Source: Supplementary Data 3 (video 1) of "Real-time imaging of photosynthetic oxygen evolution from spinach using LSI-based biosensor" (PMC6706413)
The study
The authors lay excised pieces of spinach leaf (about 5 mm × 2 mm, stomata-bearing ventral side down) on a Bio-LSI chip, an array of 400 platinum electrodes in buffer, and test whether it can image oxygen exchange under white light of different intensities and with a photosynthesis inhibitor.

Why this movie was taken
It is the real-time recording while a 30 klx white light is turned on and off; no inhibitor is mentioned for it. This is an electrochemical map, not a light micrograph. Electrodes are held at −0.5 V vs. Ag/AgCl and the signal is the oxygen reduction current. The single panel is taken to be the 20 × 20 array, one square per electrode (40 µm diameter, 250 µm pitch, so about 5 mm across). No colour scale is visible; brighter blue probably means a larger reduction current. The leaf outline, light-switching times, clock and playback speed are not shown.

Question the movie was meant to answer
Does the oxygen reduction current change when the light is switched, and if so where on the array and how does it vary over time?

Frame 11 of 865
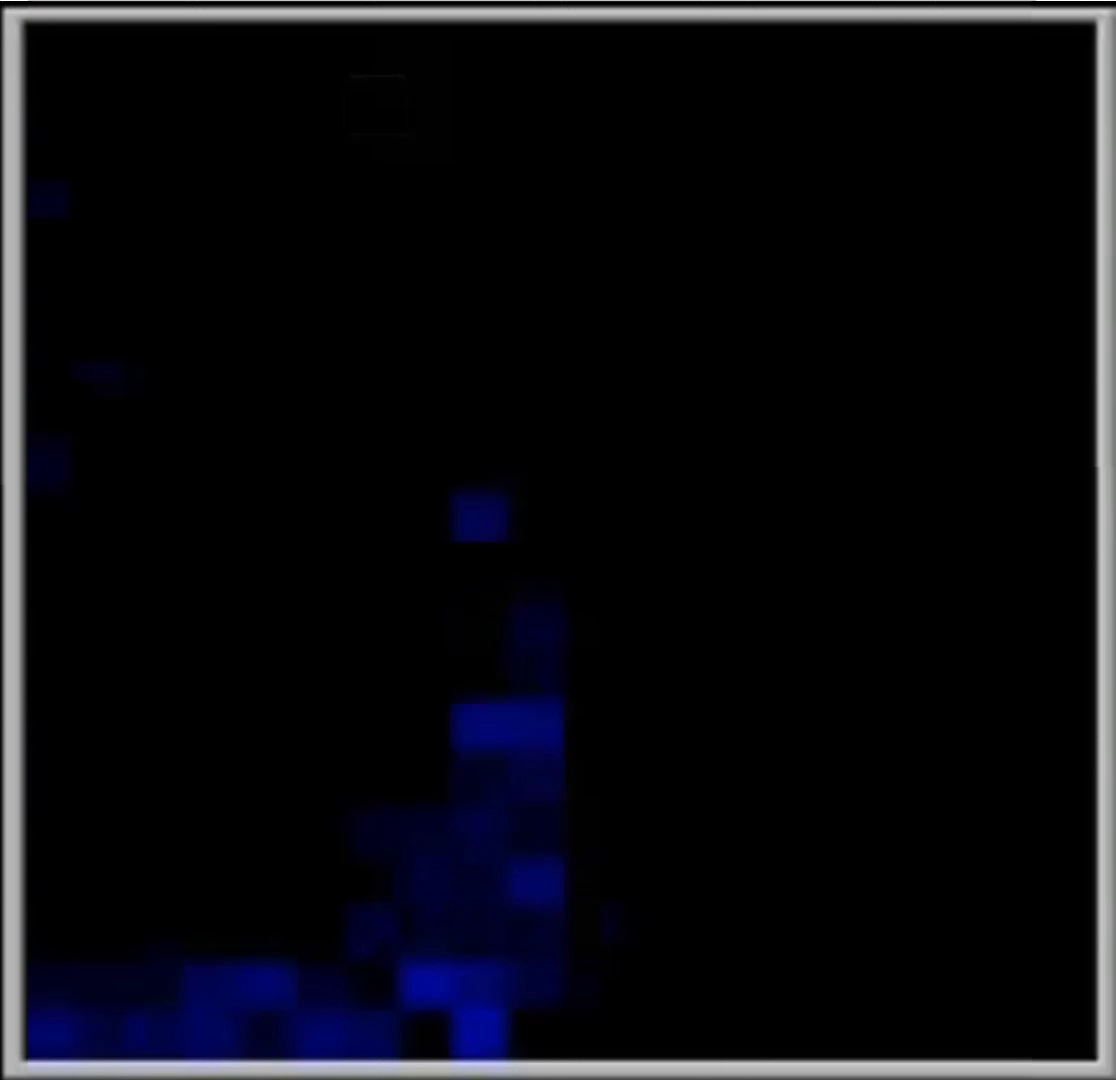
A piece of spinach leaf lies with its stomata toward an array of oxygen-sensing electrodes. In its mesophyll, chloroplasts use light to drive photosystem II, which splits water and releases oxygen, while mitochondria consume oxygen in light and dark alike. Net exchange is the balance of the two. Oxygen should reach the buffer through the air spaces and stomata, or leak from the cut edges, and be reduced at the platinum beneath. Switching a 30 klx light on and off tests how quickly, and where, photosynthesis overtakes respiration.

The first oxygen signal is just emerging. In the opening frames every electrode, covered or bare, reads at the bottom of the display; from about frame 7 current appears in an irregular strip along one margin and along the adjoining end, bordering a region roughly 2 mm wide that matches the leaf piece. Because these electrodes read nothing moments earlier, fixed offsets are unlikely; tissue at the cut edges is probably starting to release oxygen, perhaps because the light has just come on, although the light state is not shown. Closer contact with the chip there could also make the response visible first. The interior still shows no release. Aerated buffer alone should give current, so the uniformly dark start means the display is probably thresholded or baseline-subtracted, and the dark areas are not oxygen-free.

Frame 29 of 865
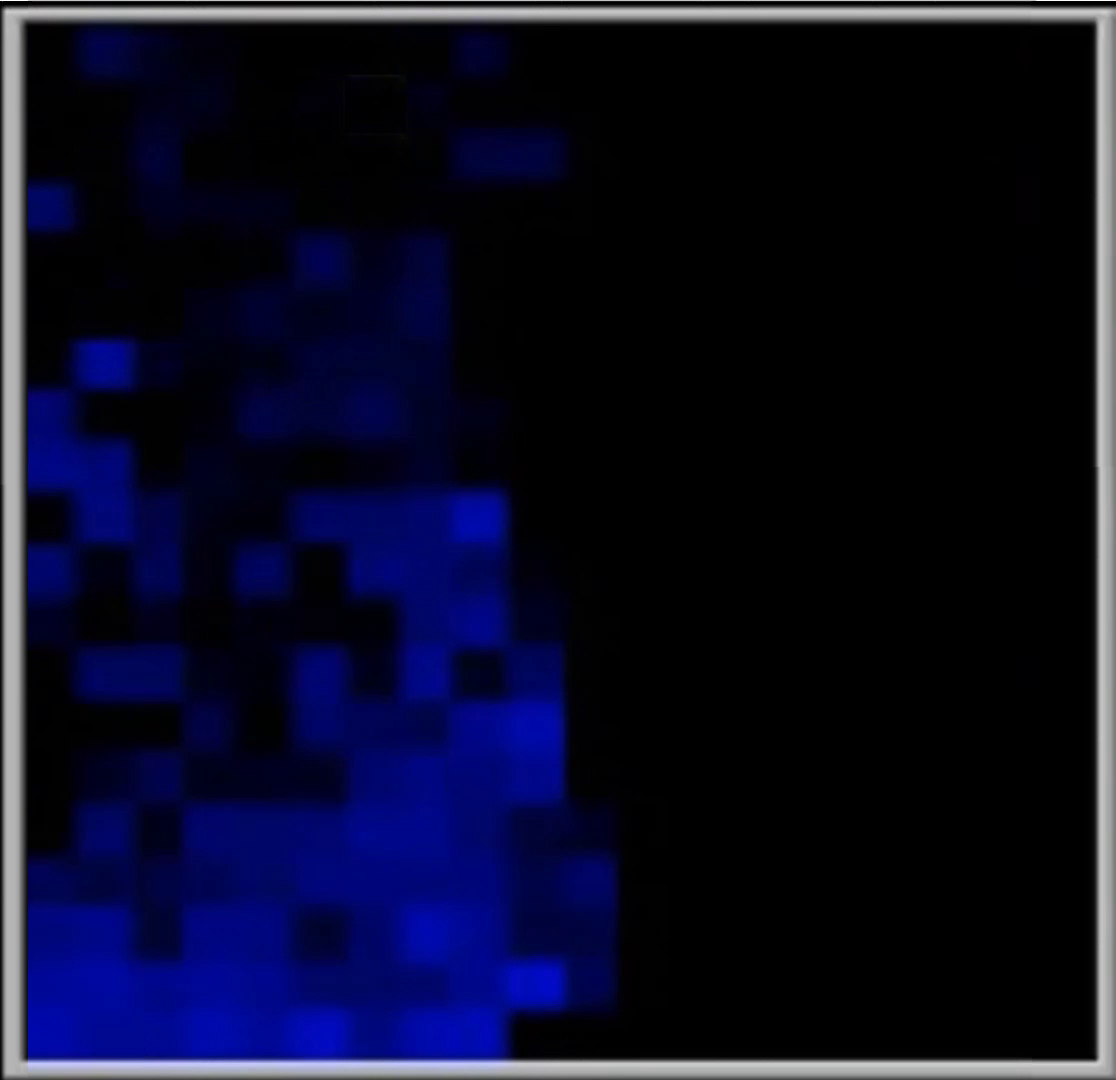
The leaf piece now appears to be releasing net oxygen, probably because the light has come on and water splitting at photosystem II is outpacing mitochondrial respiration. Reduction current has grown from the early margin and the adjoining end into a band 2 to 2.5 mm wide, close to the leaf's width, while the rest of the array stays dark. This sustained rise makes fixed electrode offsets an unlikely cause, and it supports a baseline-subtracted display in which bare buffer reads near zero.

The rise is uneven: the end and margin lead, and the interior and far end remain patchy. Oxygen may escape more readily at cut edges, or the tissue may sit closer to the electrodes there; a gradual rise crossing a display threshold could also look like a spreading front. Single electrodes flicker on and off, so the gaps cannot be read as closed stomata, especially since several stomata normally fit within one 250 µm pitch.

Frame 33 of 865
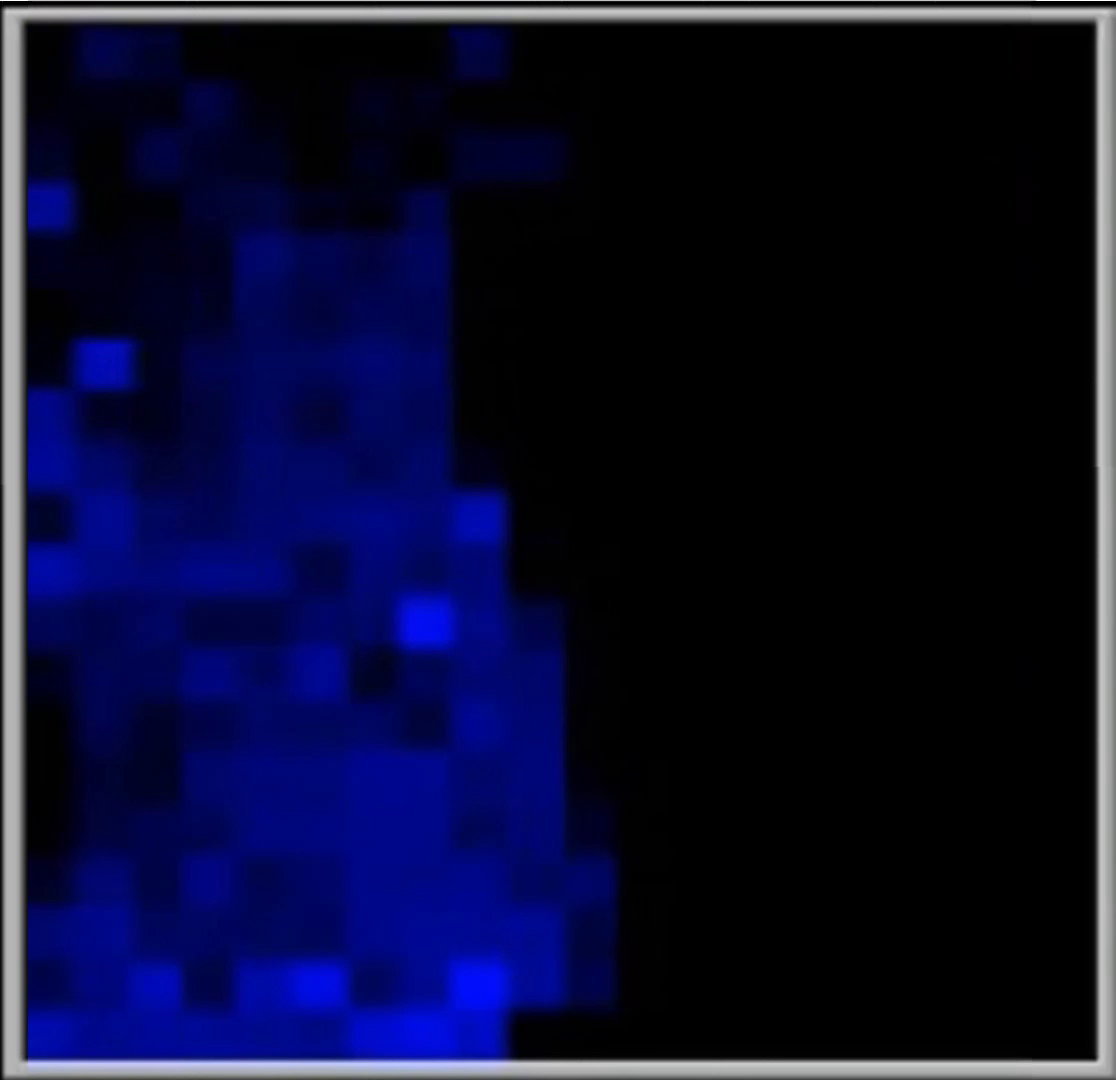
The mesophyll across the leaf's interior is now catching up with the margin in net oxygen release. Most of the dark gaps mid-piece have filled with weak to moderate reduction current, and the signal has extended toward the far end, while the early-responding end has brightened only at scattered electrodes. The interior rises broadly in place rather than as an inward-moving front, which favours oxygen arriving from the tissue directly above each electrode over entry from the margin.

The interior may lag because dark respiration had drawn down oxygen in the thin buffer layer under the leaf, a deficit photosynthesis must first refill; slower photosynthetic induction or looser contact there could look the same. The far end and parts of the opposite side remain dim.

The band's border against the bare array has barely moved, so any oxygen escaping sideways is probably diluted below the display threshold. The brightest single electrodes change between readings, so they do not mark individual stomata.

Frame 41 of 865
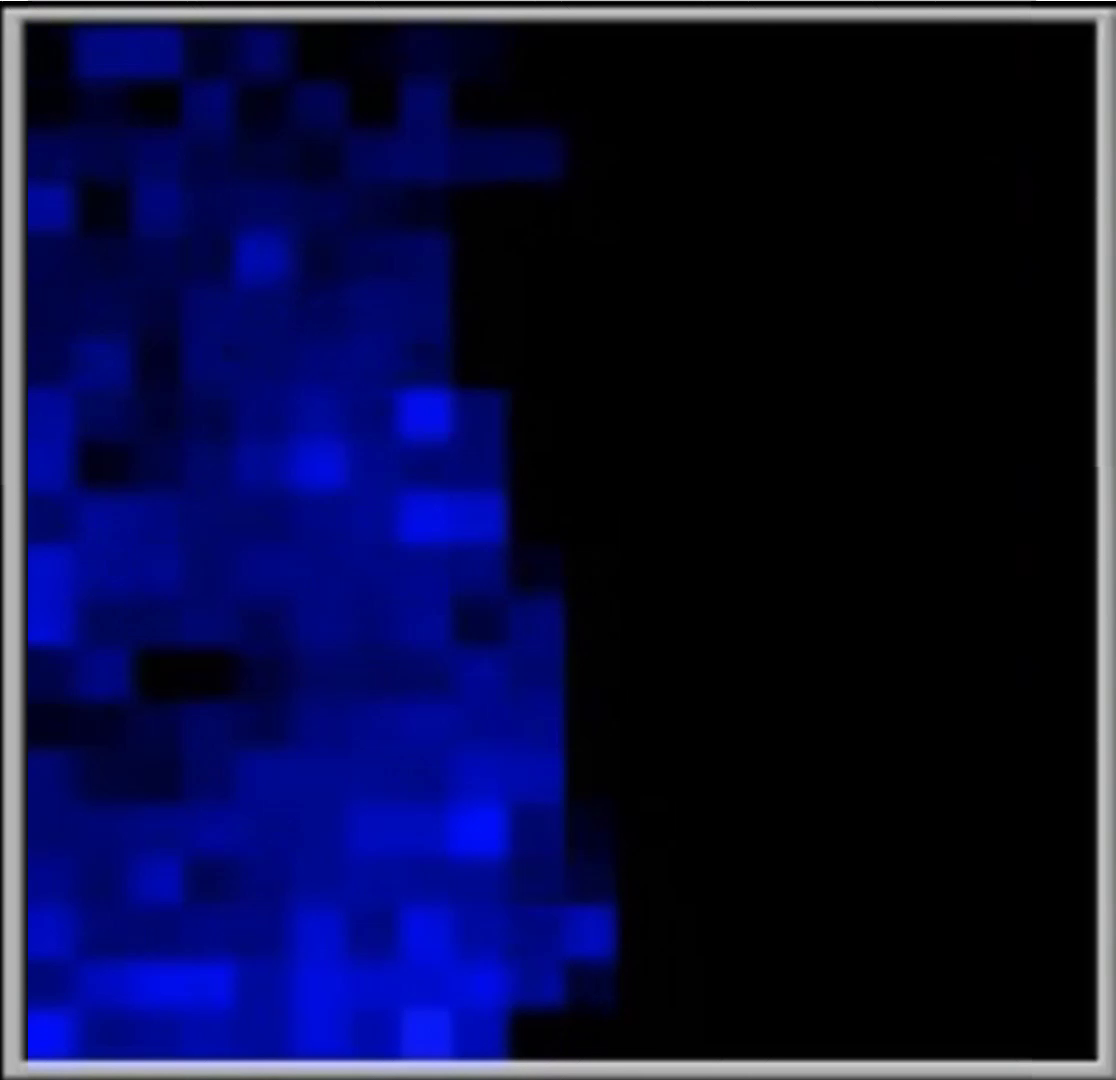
The leaf piece is still adding oxygen beneath it faster than respiration and diffusion remove it, so photosynthesis has not yet settled into a steady balance. The far end, mostly dark before, now carries weak, patchy current, and the early-responding end has brightened across most of its width. Tissue along the whole piece therefore appears to be contributing, but the end-to-end gradient persists. That suggests lasting differences in release or leaf-to-electrode distance, beyond a simple delay in starting.

A weak patch remains midway along the side opposite the bare array. Its darkest electrodes change, but the surrounding area stays low, so a thick vein, damaged mesophyll or a local gap under the leaf is possible; this map cannot separate them.

The border with the bare array has shifted by at most about one electrode. Oxygen normally diffuses 250 µm through water in tens of seconds, so escaping oxygen is probably being diluted into the buffer and partly consumed at the electrodes, although the unknown playback speed leaves this uncertain.

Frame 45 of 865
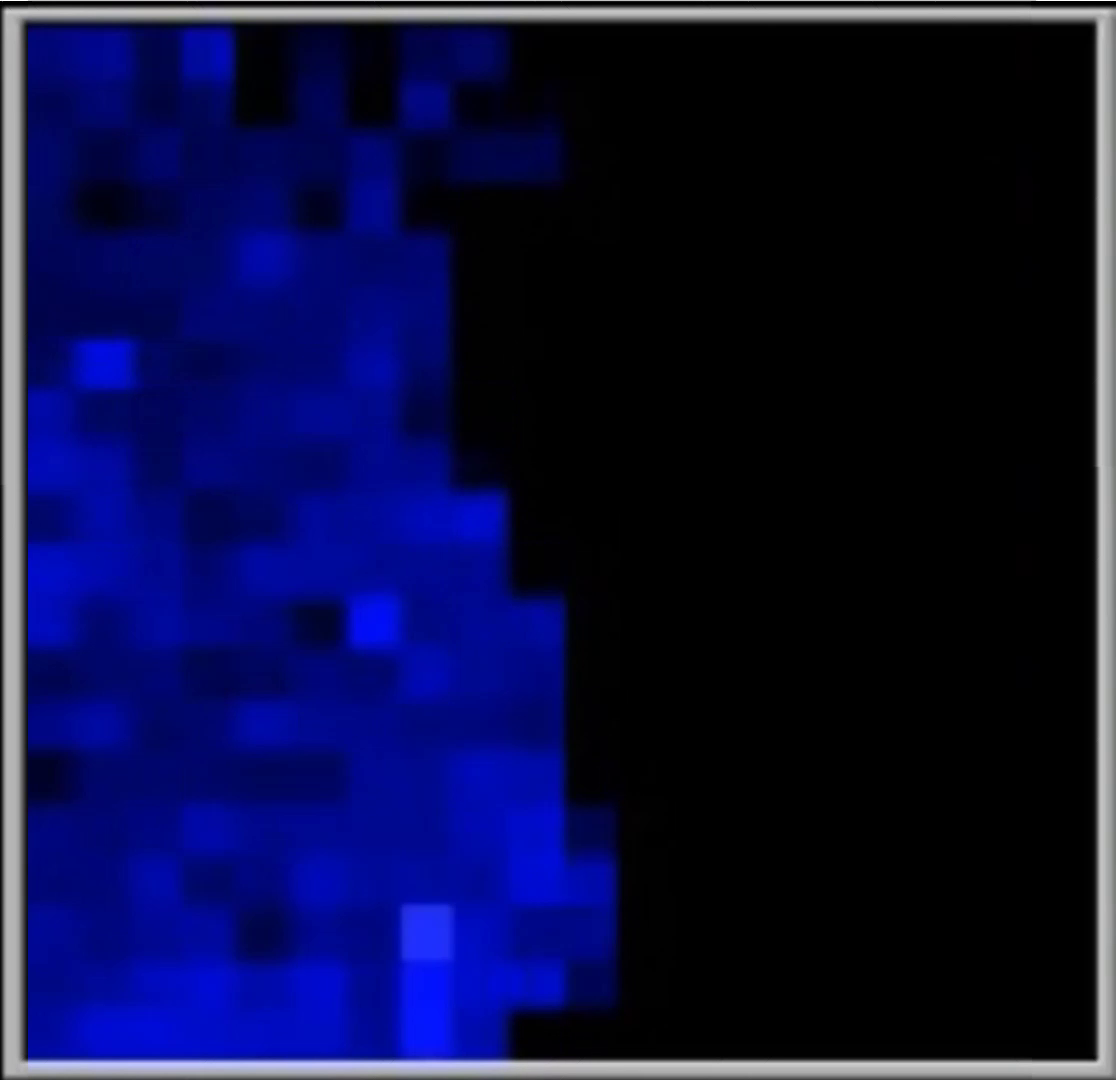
The leaf piece is still releasing net oxygen, and the buffer beneath it is becoming more evenly oxygenated as its weaker regions gain. The low patch midway along the side opposite the bare array now carries weak to moderate current, and the far end has filled further, though a few electrodes there still read near zero. This corrects my earlier suggestion of a thick vein or damaged tissue: the patch was probably mostly late, either because photosynthesis started more slowly there or because a larger oxygen deficit had to be refilled. Oxygen diffusing sideways under the leaf could also have helped level it.

The early-responding end remains strongest but has gained little overall; its brightest electrode is too isolated to count as a local burst. The end-to-end gradient is therefore shallower but not gone. The border with the bare array has lost electrodes in places and gained them in others, so the detectable oxygen remains confined near the tissue.

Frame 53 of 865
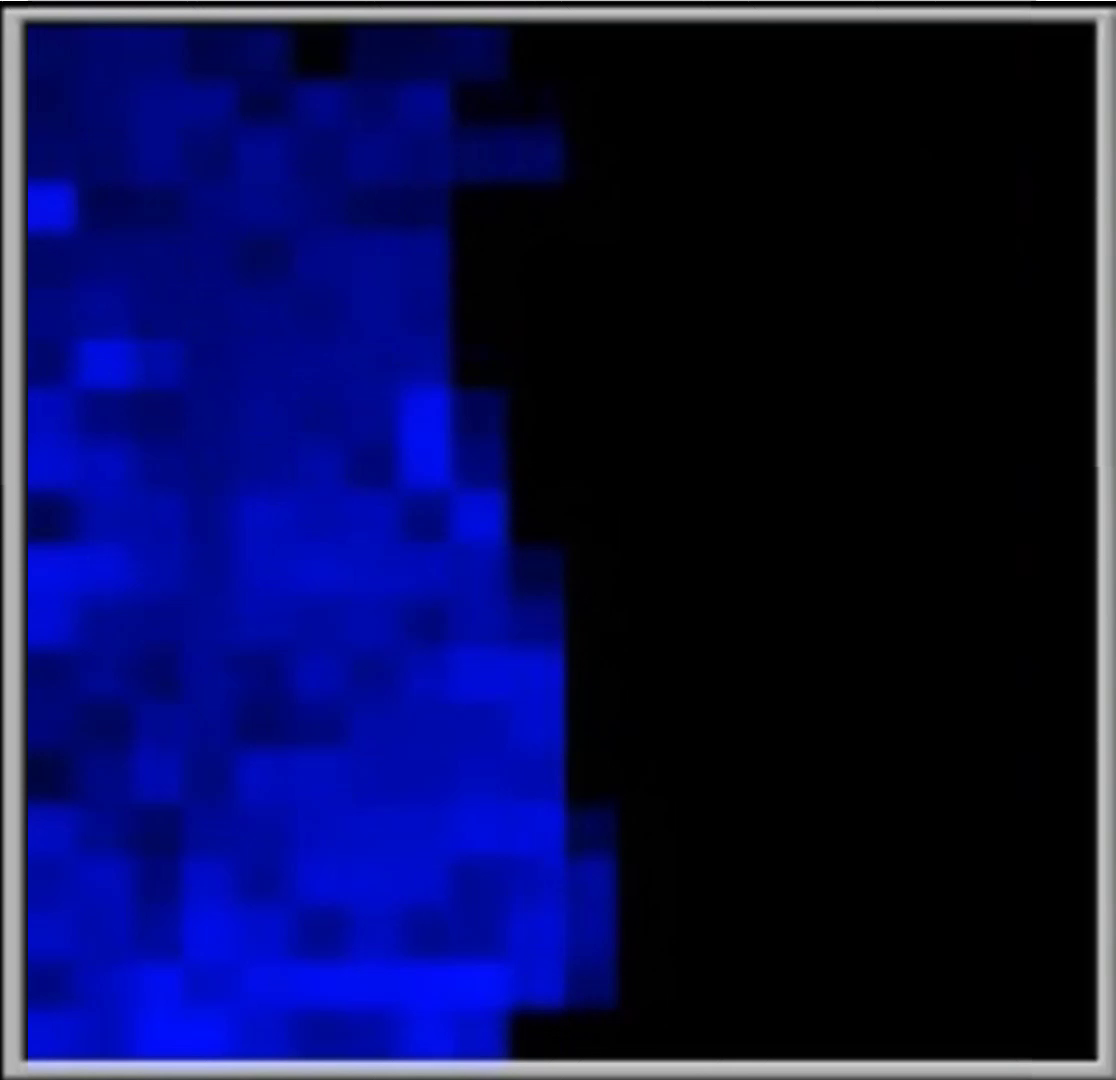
The leaf piece is still enriching the buffer beneath it, so oxygen release has not yet come into balance with respiration, diffusion and consumption at the electrodes. The early-responding half has brightened broadly while the far end has filled almost completely, though weakly. My last note made too much of a flattening gradient: the strong end had only paused or fluctuated, and the end-to-end difference remains clear. Continued activation of the Calvin cycle could be raising photosynthesis, but a steady release accumulating in the thin layer under the leaf would look similar.

Within the stronger half, tissue near the bare-array border reads higher than much of the opposite side. Simple trapping under the leaf should favour the interior, since oxygen is lost sideways at the edge, so easier escape through cut tissue or closer contact probably contributes there. The border has gained only an electrode or so in places, and the bare array still shows no detectable rise.

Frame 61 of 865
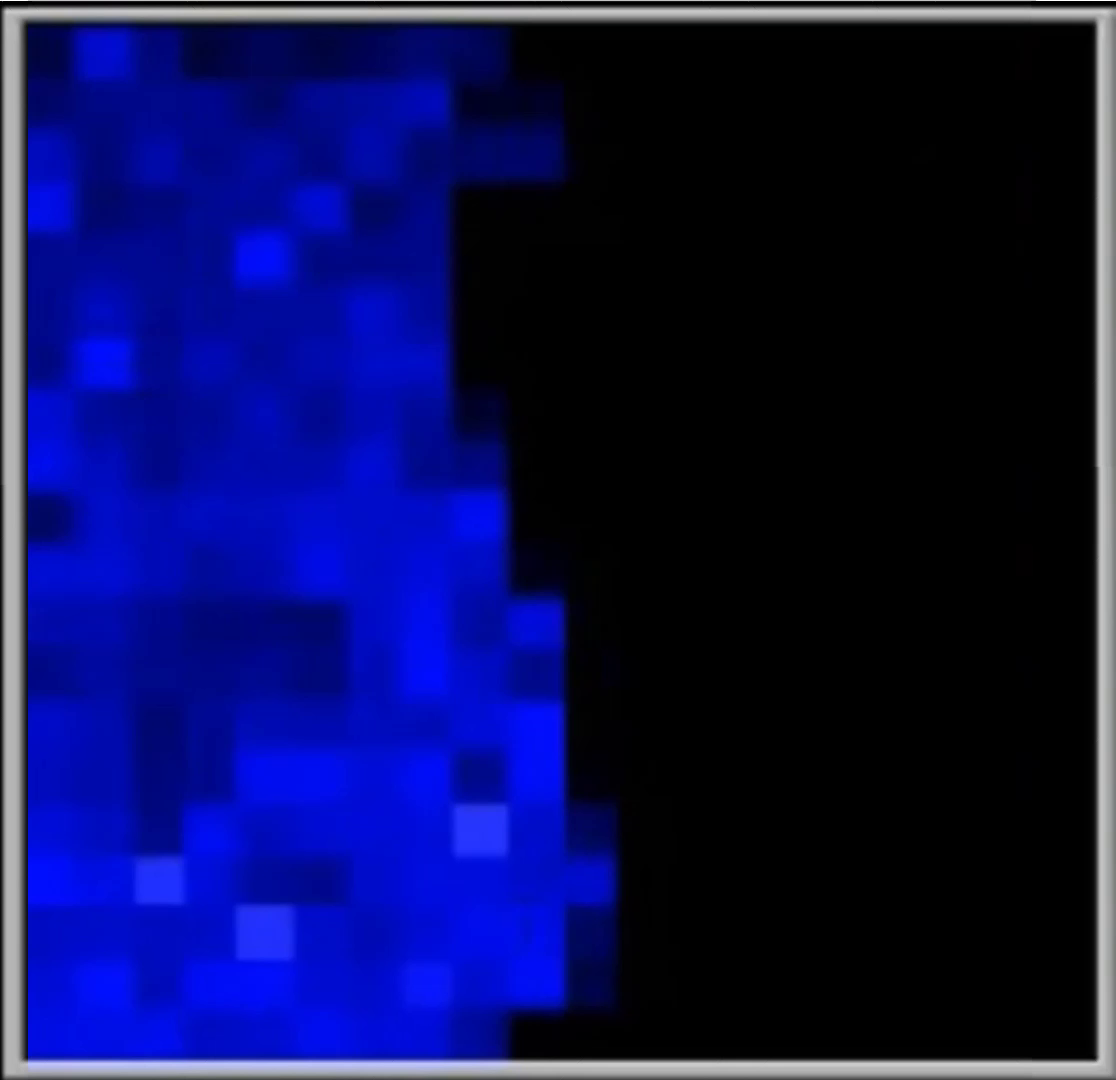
The leaf piece is still a net oxygen source, and the rise involves its whole length. Current has increased moderately in both halves, including the far end, where a last near-zero gap has filled. A rise shared by strong and weak regions fits mesophyll photosynthesising throughout while oxygen builds up beneath it; further photosynthetic induction could contribute, but this map cannot separate the two. A few electrodes in the early-responding half now exceed earlier levels, but they switch position between readings, so they show local maxima or noise on a higher background rather than fixed outlets.

One interior area of that half, about a millimetre across, still reads lower than the tissue around it, especially toward the cut end. It is nevertheless gaining nearly as much as its surroundings and trails the cut-end side by roughly ten to fifteen frames. That parallel climb fits tissue that started late, or beneath which a larger oxygen deficit had to be refilled, more simply than inactive mesophyll; slightly weaker release or looser contact could still contribute. The border with the bare array has hardly moved, so detectable enrichment remains confined to the leaf's footprint.

